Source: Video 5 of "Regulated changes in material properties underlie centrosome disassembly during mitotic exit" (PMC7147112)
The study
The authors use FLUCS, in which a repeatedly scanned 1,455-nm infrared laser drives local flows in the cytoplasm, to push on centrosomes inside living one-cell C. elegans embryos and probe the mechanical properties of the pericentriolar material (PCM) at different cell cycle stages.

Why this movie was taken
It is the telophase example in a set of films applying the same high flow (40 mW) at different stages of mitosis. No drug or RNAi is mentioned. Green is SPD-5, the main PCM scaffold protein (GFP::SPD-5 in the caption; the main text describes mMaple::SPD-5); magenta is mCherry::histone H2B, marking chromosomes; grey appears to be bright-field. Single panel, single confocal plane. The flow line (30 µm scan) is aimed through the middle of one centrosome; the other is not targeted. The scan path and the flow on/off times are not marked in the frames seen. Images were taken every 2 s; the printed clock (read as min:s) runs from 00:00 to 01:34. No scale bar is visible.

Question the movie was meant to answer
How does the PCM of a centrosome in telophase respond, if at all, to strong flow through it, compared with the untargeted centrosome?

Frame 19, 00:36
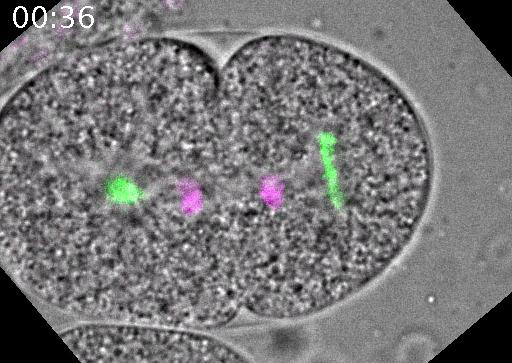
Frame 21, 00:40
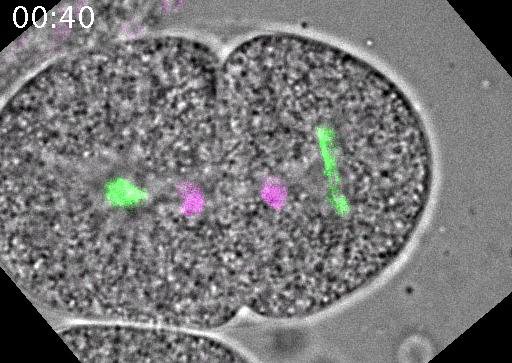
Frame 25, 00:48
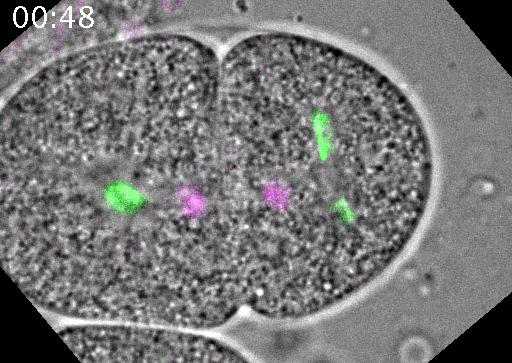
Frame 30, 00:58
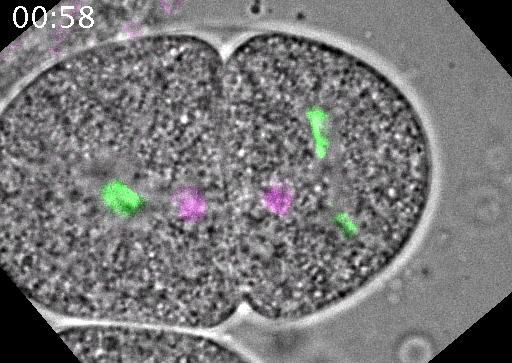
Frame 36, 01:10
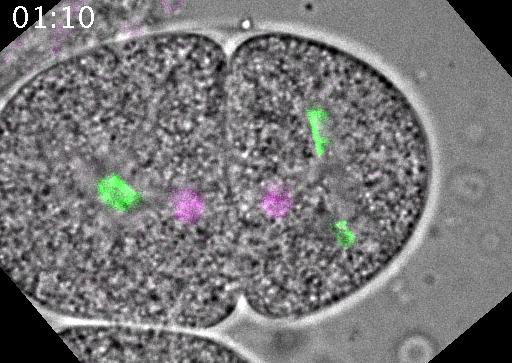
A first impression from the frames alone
The fragments take turns: the larger moves mainly while the cytoplasm streams, the smaller mainly after it stops. Seen: relative to the posterior chromatin, the larger piece does most of its travel up to about 00:48, then nearly stops as the stream dies. The smaller piece moves little up to then and does most of its travel from about 00:48 to 01:22. Established: at this scale cytoplasm has no inertia, so motion after flow ends needs another force. Inference: flow probably carried the larger piece, while a separate pull, perhaps cortical dynein on residual astral microtubules, moved the smaller one. Flow along the bar toward the leading furrow may have held the smaller piece back, and its end released it. This separates the flow part of the break from the endogenous part more sharply than total gap width does.

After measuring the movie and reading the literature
Broken centrosome pieces stop moving at different times
In one filmed worm embryo, a flow in the cell accompanied the tearing of a centrosome: the larger piece stopped soon after the flow stopped, while the smaller piece moved the other way from the moment of the tear and kept going for about another half minute, along with slower drift of the cytoplasm around it.

The tests that would settle this, namely imaging microtubules or dynein, removing GPR-1/2, reversing the flow and repeating it in more embryos, cannot be run on these files. What follows is one embryo, one fracture and two pieces.

A posterior centrosome in telophase is drawn into a bar and snaps. The first reader saw its pieces 'take turns', with the smaller freed when flow stops. The different time courses are real; the proposed switch is not.

Slide debris is fixed to about half a pixel through nearly all of frames 22-48. Granules show one loop running along the bar, on from about 00:26 to 00:50; calling it FLUCS is inference, as the laser is unmarked.

The larger piece starts with the loop and its lab-frame speed falls to 0.01+/-0.04 px/s once the loop has gone. Flow clearly matters to it, but it may not be a passive rider: it outran neighbouring granules about three-fold, matched only the fastest ones, and was already quick when the loop was at 0.3-0.55 of peak.

The smaller piece makes three quarters of its travel after frame 21 later than 00:48 (7 px, then 23 px), but that compares 8 s with 34 s. By rate it goes outward at 0.91 px/s relative to chromatin from rupture, while flow still runs, and 0.69 px/s after it. Rupture, not the end of flow, marks its start, to within a focus jump. Before flow its end was already moving outward at 0.89 px/s, and while the bar was whole in the flow it moved back at 0.47 px/s. An outward pull, masked by flow until the bar snapped, fits; so in part do natural flattening and spindle tilt.

The strongest evidence against a private pull is the cytoplasm. Granules beside the lower end also moved up before the break, turned down at about the break, and drifted down after the loop stopped, at roughly 40-60% of the piece's displacement. Because the larger piece also outran its granules, this ratio may reflect blurred flow measurement. Whether drift carries the piece or the piece drags the cytoplasm is open.

Repeats: 0 of 2. In Video 4 the pieces part together and one fades; Video 6 ends just after the break.

The source paper already proposes that flow-weakened scaffold is pulled apart by microtubule forces, and cortical forces are known to pull SPD-5 packets away. The paper stops measuring at fracture and its Fig. 1F telophase row is another embryo. What is left as new is a modest description: two time courses against measured flow, with the cause untested.

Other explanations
1. Local cytoplasmic drift carries the smaller piece (recirculation, furrow or other endogenous flow): about 30%. For: granules in a wide lower region go the same way, reverse at about the same time, and H2B drifts at 0.26 px/s. Against: measured granule displacement is only about 40-60% of the piece's; but PIV in one bright-field plane may be low. The drift could instead be cytoplasm dragged by a pulled piece; direction of cause cannot be told.
2. Pull also stretches the larger piece, with flow only weakening the scaffold (the paper's own model): compatible with the best explanation, not separable here; supported by points b and c.
3. End of flow released the smaller piece (first reader): about 5%. Against: outward motion starts at rupture and does not accelerate at 00:50.
4. Elastic recoil: about 5%. Against: motion lasts over 40 s; the paper saw no recoil after FLUCS (Fig. 2F, gpr-1/2(RNAi)).
5. Focus or out-of-plane motion, natural flattening or rotation alone: about 10%. For: focus jumps at 20-21, 27-28; single plane. Against: static debris fixed, three thresholds agree.

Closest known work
Nearest: PMC7147112 (source, opened): already proposes flow-weakened PCM pulled apart by microtubule forces. Left as new: the two fragments' separate time courses against measured local flow, in one embryo.
PMC6684319 Magescas 2019 (opened passages): SPD-5 ruptures into packets pulled from centrioles by cortical forces; no rupture in gpr-1/2(RNAi). Differs: no imposed flow.
PMC5829501 Enos 2018 (opened passages): pulling forces help take apart posterior PCM. No fragment-against-flow tracks in the passages read.
PMC13643532 Mirabello 2026 (opened): posterior centrosome flattens naturally in telophase; some GFP::SPD-5 alleles block it. Can account for part of the elongation.
PMC12677620 (opened passages): PLK-1 and PCM mechanics; no such tracking found.
PMC7759381 and PMC5838244 (search abstracts only): cytoplasm co-moving with asters; aster drag.

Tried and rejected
Whole-frame phase correlation locked onto the fixed black corners. Rim-texture registration was dragged by flow by up to about 6 px, so the 'rel shell' columns of a check were discarded. Centroids at frames 20-23 jump with splitting and focus; tips used. Granule sum for frames 25-29 beside the lower piece (-1.9) is spoiled by one poor window at 27-28 and not used. Fixed-pattern bias in the late drift was tested with longer lags and an upper-region control and did not explain it. Video 4 and 6 tracks are in image coordinates without correction; only simultaneity is used. My earlier statement that the smaller piece 'does not follow flow' rested on r=-0.13 with the upper flow, not its own granules, and is withdrawn; so is calling the larger piece purely passive.

